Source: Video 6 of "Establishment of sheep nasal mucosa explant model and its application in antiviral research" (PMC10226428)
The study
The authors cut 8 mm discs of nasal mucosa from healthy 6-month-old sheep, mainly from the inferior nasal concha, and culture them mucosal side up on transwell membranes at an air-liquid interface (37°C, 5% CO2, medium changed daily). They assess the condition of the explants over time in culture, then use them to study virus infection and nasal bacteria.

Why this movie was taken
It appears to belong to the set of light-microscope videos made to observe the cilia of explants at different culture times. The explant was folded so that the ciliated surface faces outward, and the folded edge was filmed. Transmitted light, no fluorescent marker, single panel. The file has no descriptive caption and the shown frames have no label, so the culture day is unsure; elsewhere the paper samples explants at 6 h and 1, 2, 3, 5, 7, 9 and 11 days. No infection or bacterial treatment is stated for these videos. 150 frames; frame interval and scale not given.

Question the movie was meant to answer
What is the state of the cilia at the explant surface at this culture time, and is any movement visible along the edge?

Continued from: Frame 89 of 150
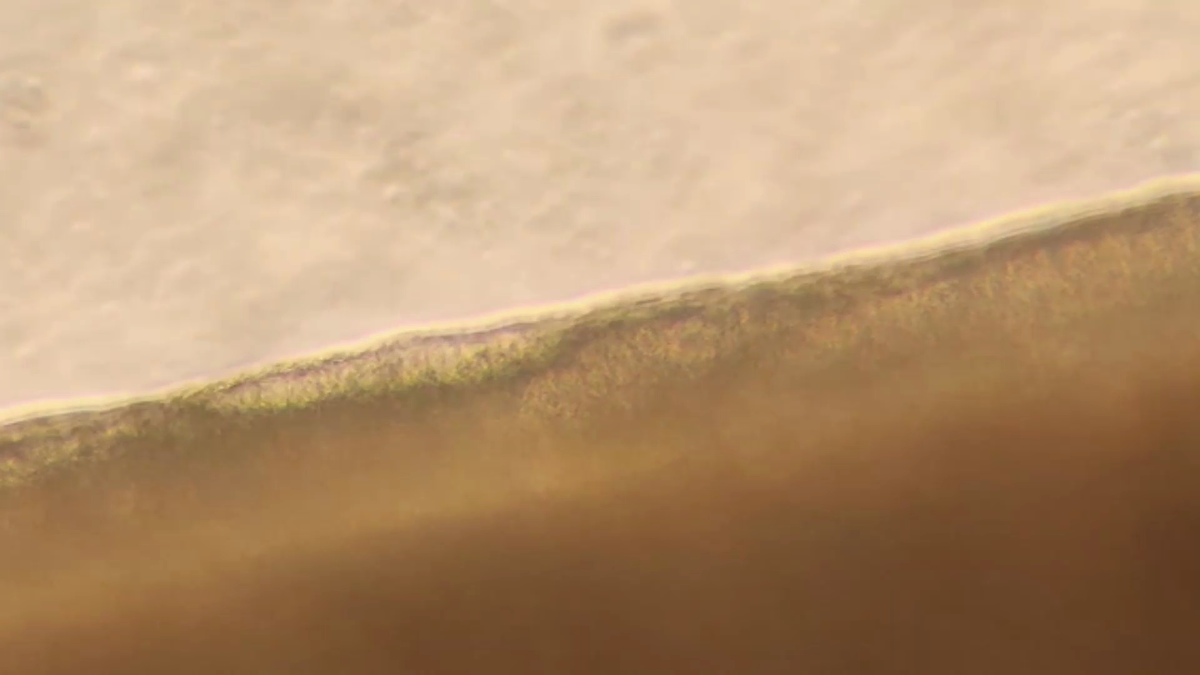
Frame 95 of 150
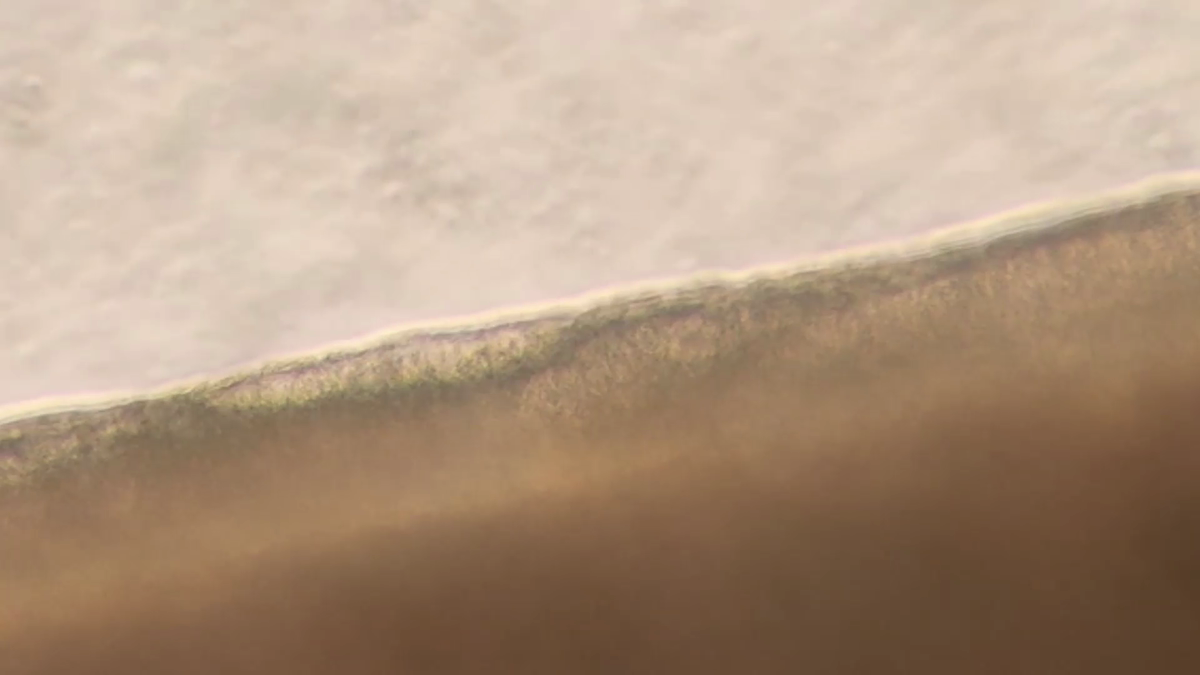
Fluid is moving close along the mucosal surface here. The clump seen farther out fades and is lost, probably leaving the field or the focal plane, but a faint body just outside the rim keeps travelling the same way, nearly parallel to the epithelium. Transport near the surface is what beating cilia would produce, though a body that only overlaps the rim in projection could be in fluid at another depth.

A small pale speck just outside the rim holds its place throughout. A free particle so close to a ciliary field ought to move, so the speck is probably stuck to the dish, like the fixed background texture, or held in mucus. It does not show that the cilia are still.

The epithelium stays anchored and continuous. The texture beneath the rim keeps its pattern while the rim itself flickers rapidly along most of its length. No stroke or wave can be traced. The paler tone reaches tissue and cell-free fluid together, so it is another camera shift.

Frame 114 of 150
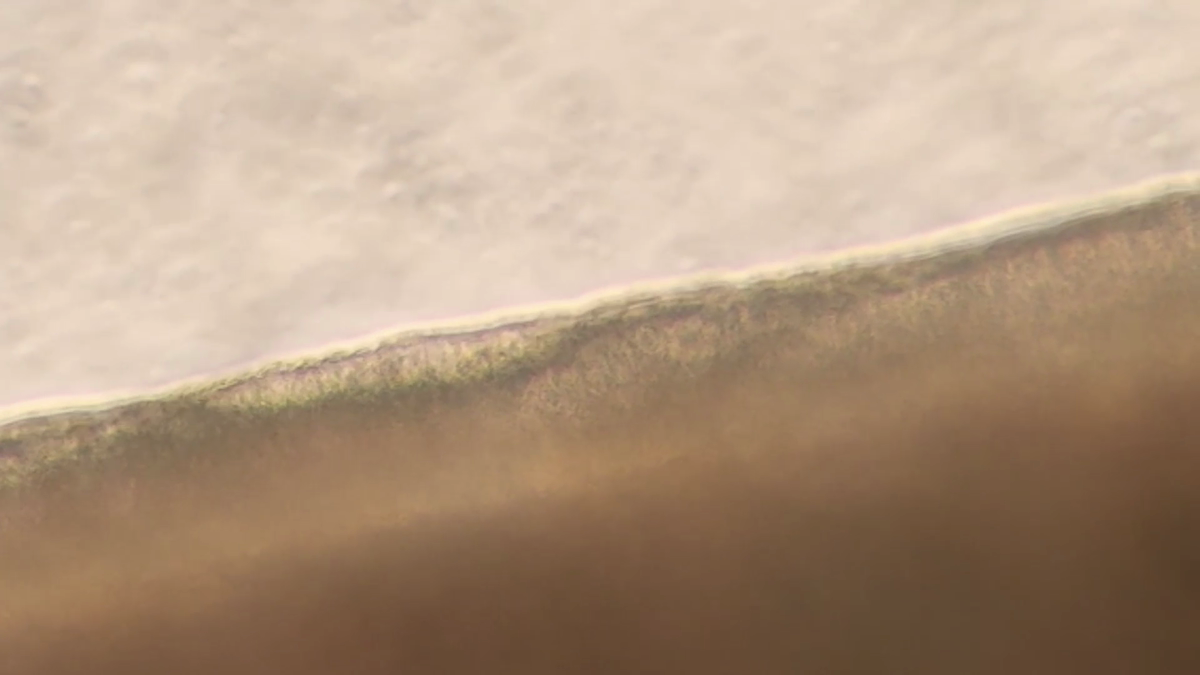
The fluid still flows along the mucosa: a faint body close outside the rim travels steadily downstream, following the epithelium, and passes out of view before the end. Its even progress along the surface fits ciliary transport. It moves about as fast as the earlier clump did well away from the rim, so the expected fall of speed with distance is not shown; depth differences could hide it. Other faint, defocused bodies come into view upstream late in the interval.

The body continues past the downstream stretch where rim flicker is weak. Fluid pushed by neighbouring cilia could carry it there, but so could a bulk current.

The epithelium stays anchored and continuous, with no cell seen detaching. The boundary where one stretch of the striped band meets its neighbour keeps its shape, as expected of cells still held together. The rim's grain changes in every frame without a direction. Focus changes or video noise should disturb the fixed tissue texture too, and it stays steady, so fast, sparsely sampled ciliary beating is more likely.

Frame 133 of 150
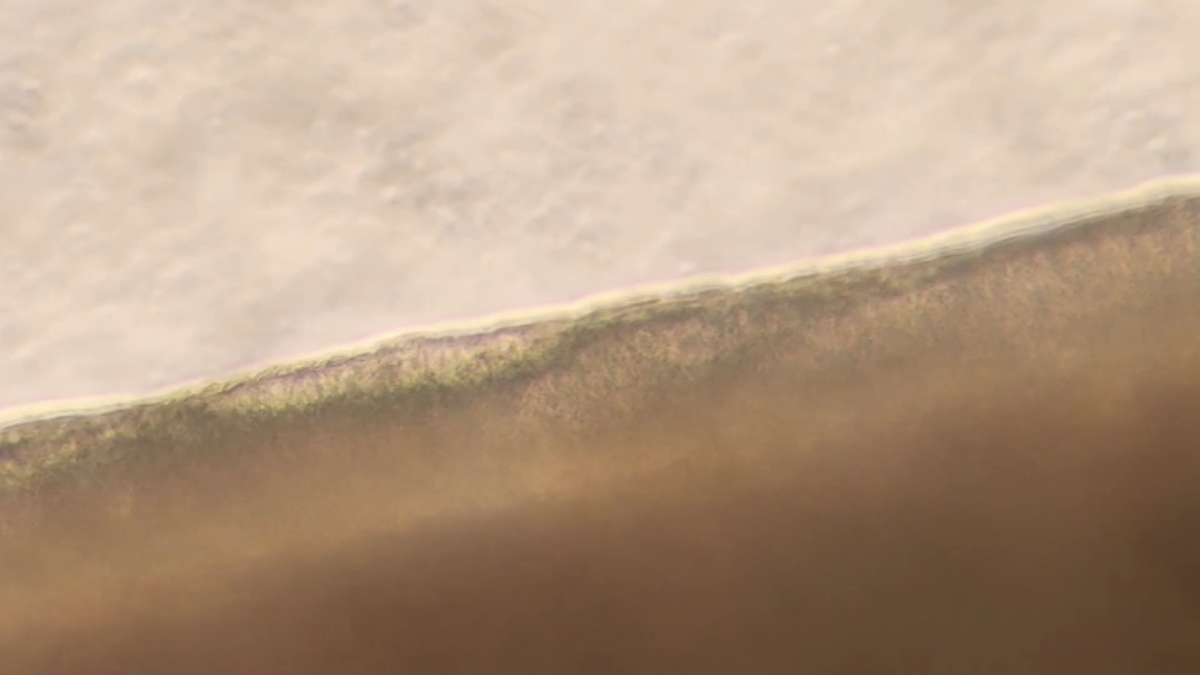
The fluid keeps flowing past the mucosa: two faint, out-of-focus bodies, probably shed cells or mucus, travel the same way in mid-fluid, one well upstream of the other. They move at closely similar paces and edge away from the epithelium, so the current spans much of the visible border. Such a shared current could come from a long ciliated surface, but convection would also move distant bodies together.

The mucosa is unchanged in structure: the epithelium stays continuous and anchored, the striped band keeps its boundaries, and no cell is seen leaving the surface. The pale speck just outside the rim is still in place, so it is probably stuck to the dish or held in mucus and says little about the cilia.

The rim's fine texture still changes in every frame along most of the border, while the tissue behind stays steady. The changes have no followable direction, so they show fast movement, probably of cilia, without revealing a stroke or a metachronal wave.

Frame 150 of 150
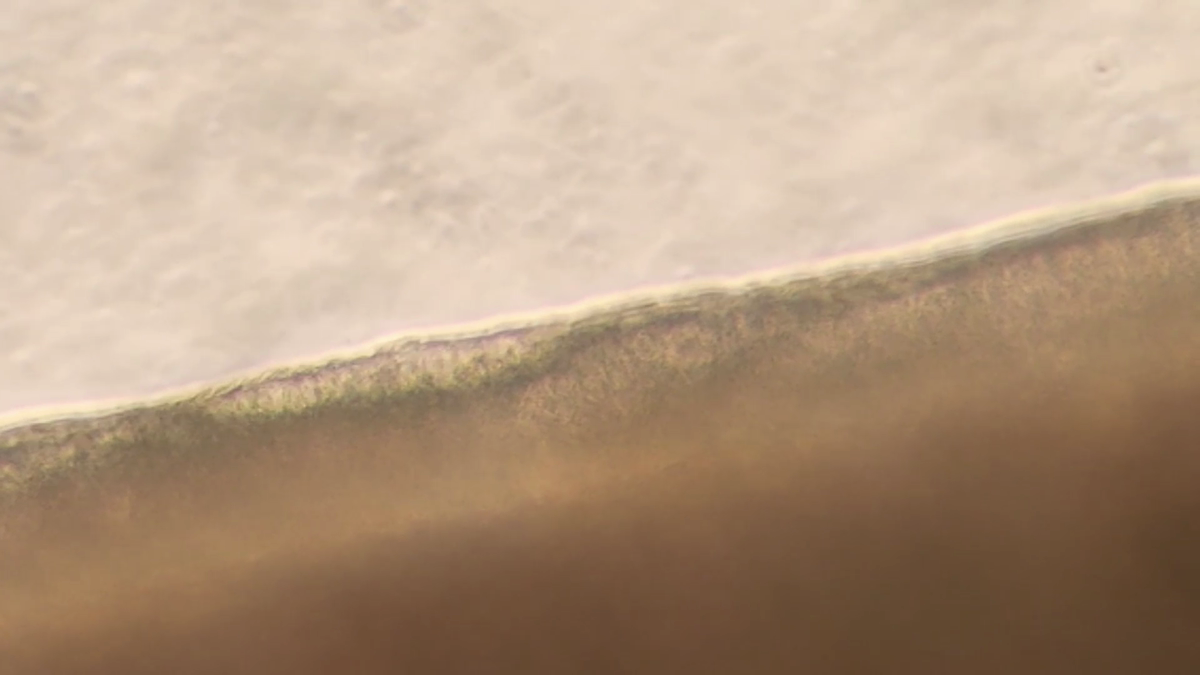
Fluid beside the mucosa is still moving in the same direction as the recording ends. A small particle in mid-fluid darkens and sharpens as it travels along the border at a nearly even pace, edging slightly outward, so it is probably coming into the focal plane; it could be a shed cell, mucus fragment or debris. A second faint body follows upstream. A third travels nearer the rim on the upstream side, at least as fast as the others.

Movement near the surface is a better test of ciliary pumping than motion far out, and this one agrees with it. Depth is unknown, so slow bulk convection is not excluded.

The epithelium ends the recording continuous and anchored, with no visible shedding. Its rim is still flickering rapidly along most of its length, as strongly as at the start, and only weakly along the stretch farthest downstream. Sustained flicker confined to the ciliated layer, together with directed flow, makes beating cilia the most likely reading, although no stroke or wave is resolved.

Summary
In healthy nasal mucosa, ciliated columnar cells beat in coordination. Dynein motors bend each cilium, and viscosity passes the push into the surrounding fluid. Goblet-cell mucus traps particles for this flow to carry. This explant kept a continuous epithelium from frame 1 to 150, with a stable striped band beneath its rim and no visible shedding. Its rim flickered rapidly in every interval along roughly four fifths of the visible border, and only weakly along the stretch farthest downstream. The fixed tissue texture behind hardly changed, so the moving part is the surface layer, most likely beating cilia. The whole field, tissue and background alike, shifts slightly over the recording, far more slowly than the particles.

Particles travelled the same way along the mucosa throughout. Two were carried in frames 1–20, and the clearer one curved outward and slowed by frame 39. A clump crossed from frame 43 to about 93. A faint body ran close along the rim at about frames 80–111, and further bodies followed from about frame 112 to 150. Tracers often paused and advanced together, probably through uneven frame timing. The tint change, strongest around frames 61–89, came from the camera.

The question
The movie largely answers the question. Movement along the edge is visible in two forms: sustained one-way fluid transport, and rapid flicker confined to the surface layer. Together they make active cilia at this culture time the most likely state. The flicker alternates from frame to frame instead of drifting, and it kept the same strength when the clump nearly stalled (frames 58–60). Individual strokes, beat frequency and travelling waves are not resolved, because the pattern changes within one frame and frame timing is uneven. Convection could contribute to the flow. Five other movies of this study show similar rim flicker, so they offer no still-cilia control. The culture day remains unknown.

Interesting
1. The clump slows by about a third as it moves outward (frames 43–87), and an earlier particle does the same (frames 1–39). A flow driven from the ciliated wall would weaken with distance, but a body near the rim (about frames 80–111) was not clearly faster. Confidence is high in the paths, low in the cause. Add beads, map speed against distance and depth, and compare with a dynein-inhibited or fixed explant.

2. Rim flicker is weak along the downstream stretch, where parallel lines along the rim are clearest (frames 94–116). This could be a patch without cilia, cilia held under mucus, or a part of the fold that is out of focus. Confidence is high in the difference, low in its cause. Refocus there, wash with a mucolytic, and stain acetylated tubulin and MUC5AC.

3. The striped band has a persistent boundary between neighbouring stretches (frames 1, 54, 95 and 150). It could mark a surface furrow, a gland opening or a change in cell composition. Confidence is moderate that it is structural, because it keeps its shape. Section the same site, stain for ciliated and goblet cells, and film both sides at high speed.

